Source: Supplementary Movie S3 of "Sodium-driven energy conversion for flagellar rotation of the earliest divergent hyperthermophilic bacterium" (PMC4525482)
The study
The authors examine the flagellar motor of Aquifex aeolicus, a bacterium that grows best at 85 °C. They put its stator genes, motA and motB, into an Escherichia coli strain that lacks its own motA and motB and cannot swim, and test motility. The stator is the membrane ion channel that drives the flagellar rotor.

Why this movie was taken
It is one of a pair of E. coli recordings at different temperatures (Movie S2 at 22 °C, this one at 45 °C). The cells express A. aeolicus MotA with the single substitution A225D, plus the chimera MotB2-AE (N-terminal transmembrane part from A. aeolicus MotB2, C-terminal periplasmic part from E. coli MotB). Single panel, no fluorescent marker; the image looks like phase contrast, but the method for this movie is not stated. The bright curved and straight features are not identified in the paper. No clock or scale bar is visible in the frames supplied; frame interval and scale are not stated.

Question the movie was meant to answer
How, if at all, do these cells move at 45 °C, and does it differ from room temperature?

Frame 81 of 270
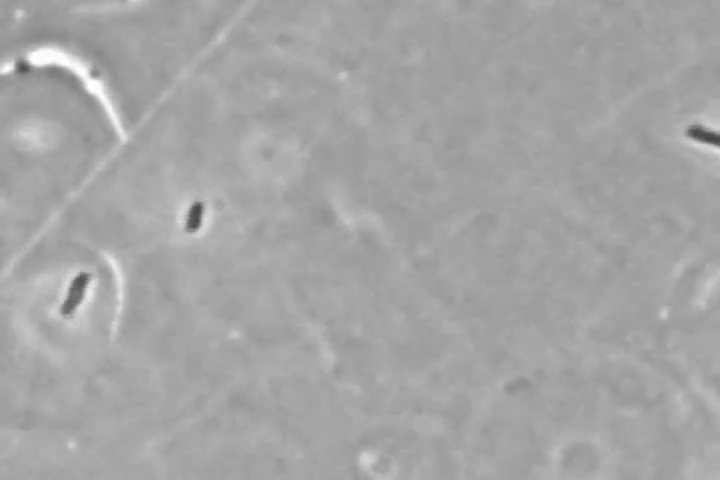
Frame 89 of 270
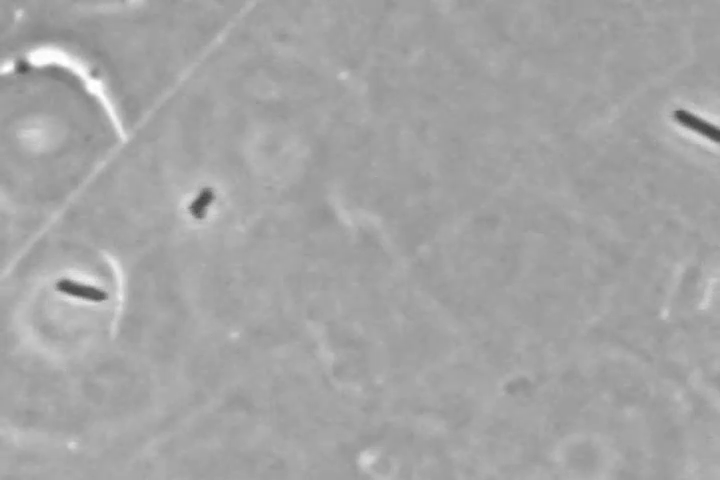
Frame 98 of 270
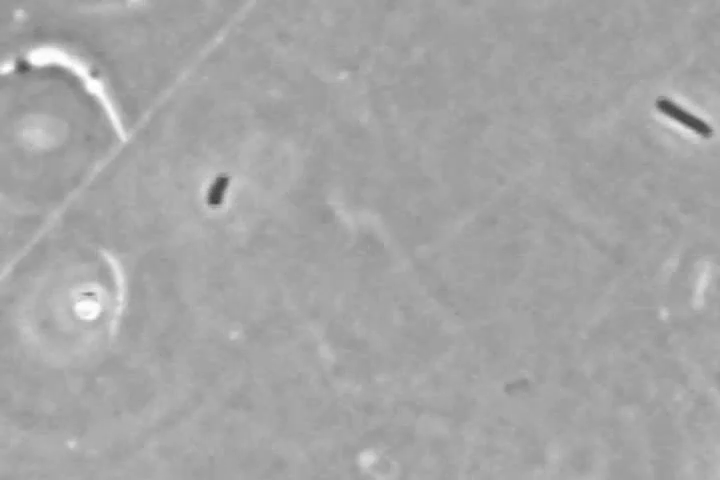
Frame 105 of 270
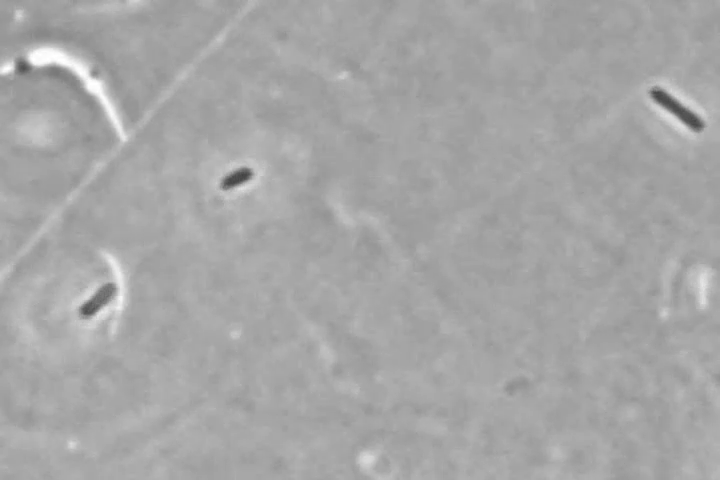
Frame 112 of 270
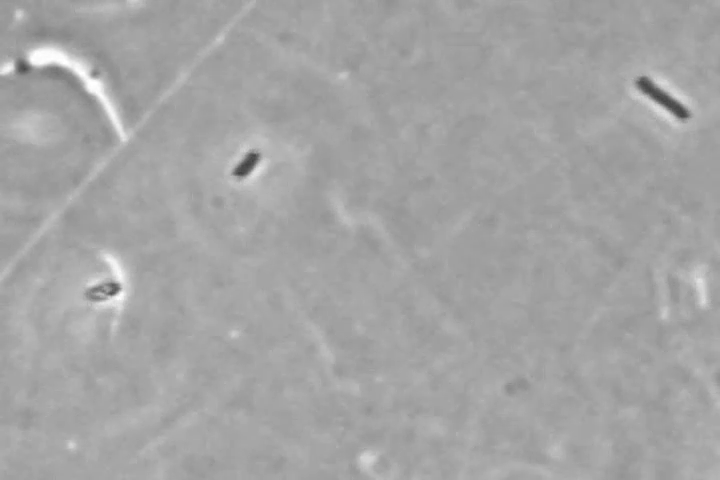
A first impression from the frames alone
A shared slow drift may account for part of the 'weak thrust', especially in the second newcomer. Seen: several bodies at different depths shift slowly in broadly the same direction. Approximate sheet positions put the longer cell (frames 150-249) and the faint ring nearing the stuck rod (193-254) at about half a sheet pixel per frame. The two defocused edge bodies are slower. The second newcomer (223-270) moves in a similar direction at about 0.7, off its mean axis. The stuck rod and strands do not move, so this is not stage motion. Inference: slow flow, varying with depth, could carry weakly propelled or unpropelled cells. This weakens the summary's count of three directed movers and its exclusion of flow. The shorter cell's return leg and the first newcomer's faster axial course are not explained by this drift alone.

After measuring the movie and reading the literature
Possible slow drift, but the newcomer wobbles
Three of four trackable slow bodies creep the same way in this 45 °C movie, so a weak current may add to the motion of one slow cell, yet that cell also rocks rhythmically as cells with turning flagella do.

The question is whether slow fluid flow, not flagella, moves some of these weakly powered cells at 45 °C, above all the second newcomer. The clean test, passive particles in the same chamber, cannot be run on this file, and the test that can be run is not decisive: after drift subtraction the newcomer's axial movement is only 1.3-2.2 standard errors.

The reader did see something. Fixed features stay within about a pixel, while three of four trackable slow bodies creep up the image at 0.3-0.5 px/frame. Over frames 84-268 zero drift is unlikely for those three (p=0.011), though they were picked after the fact. The fourth, a defocused ring the reader did not list, moves down. Its diffraction rings nearly match those of one upward mover in frames 84-175, so depth is a poor excuse, and one drift for all four is doubtful in that window (p=0.03). In three shorter windows it is not rejected (p=0.16-0.25). The longer cell's path is close to diffusion. A small flow is possible, not shown.

For the second newcomer the reader was partly right. It moves 17° from its mean axis, 0.97 px/frame along and 0.30 across, so it is not clearly off-axis; but a drift of 0.35-0.46 px/frame would remove roughly a third of its axial speed.

What speaks for propulsion is rhythm. Its body rocks at 0.18 cycles/frame with a 22° spread, beating both nulls (p=0.001). All three travelling cells in this movie show such a rhythm in at least one leg, as does the single traveller at 22 °C, where fitted drift is near zero; none of three free non-travelling cells at 22 °C does. Against this, the shorter cell lacks a clear rhythm on its two earlier legs, and a stuck cell gave one weak slow peak. Rocking implies turning flagella by established knowledge; how much of the translation they supply is untested.

So the count of three directed movers is weakened for one cell, the second newcomer, as a matter of translation, but that cell is not a passive particle on the present evidence. The longer cell needs neither flow nor thrust.

The paper calls the cells very slow and mostly jiggling, with little effect of temperature. Its displacement plot and tethered-cell data show the chimera is active and the vector is not, without a flow test in what I read. Thermal drift in heated motility chambers is already documented (PMC9069135). This is a fair caution about one movie, not a new biological result.

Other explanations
(a) Slow flow carries N2: about 0.15 as the main cause, about 0.4 that some flow adds to its path. For: 3 of 4 trackable bodies drift up (p=0.011 against none, post hoc); subtracting it takes N2 down to 1.3-2.2 SE; the shorter cell's fitted drift over the whole file is (0.31,-0.46)±(0.23,0.20); a heated chamber can convect. Against: 1 of 4 (A) goes the other way; the drift is about 0.35-0.46 against N2's 1.02; the shorter cell's fitted drift is (0.12,0.23)±(0.33,0.27) in frames 110-200; N2's rhythm.
(b) Slow bodies are only Brownian. For: single z mostly about 2; L's mean-square displacement is close to linear in lag (25, 63, 135, 268, 613 px² at 2-32 frames); no drift needed in 220-268 (p=0.26). Against: p=0.011 over the long window; A and B mildly superdiffusive.
(c) A, B and UL are weakly motile cells: would explain opposed directions; no wobble peak found in UL or B, but by a second-moment test that also missed the shorter cell, so untested.
(d) Stage motion: excluded by static features. Codec rhythm: unlikely, frequencies differ by cell.

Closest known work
Nearest opened: PMC9069135 (passages). Same: bacteria in a heated chamber, thermal drift, swimmers told from carried cells by their paths. Differs: B. subtilis, holographic depth, substantial drift mainly at 60 °C and above; it cites earlier work finding convection troublesome above 40 °C. PMC4525482 (opened, source): same strain and movie, weak motility from mean-square displacement, no flow test in the passages read. PMC7522084 and PMC3747275: abstracts only, background on helical flagella. Left as new: only that a drift of this kind may be present in this one movie, and that its second newcomer oscillates.

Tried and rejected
Mean-shift tracking of ring A was pulled by fringes, replaced by a radial-symmetry fit. Far-edge body: fit unusable. Drift-plus-axial regression: uninformative for both newcomers. Second-moment wobble test: missed the shorter cell (p=0.21) though it found the S2 swimmer; longer cell's peak lies at the band edge. Angle test on the longer cell, frames 60-110: p=0.001 shuffled but 0.12 autoregressive, so no claim. Twenty-four-frame step cosines had 7 steps per pair and are not used. My first version called the interpretation 'not supported'; the standard errors in a check do not bear that out.

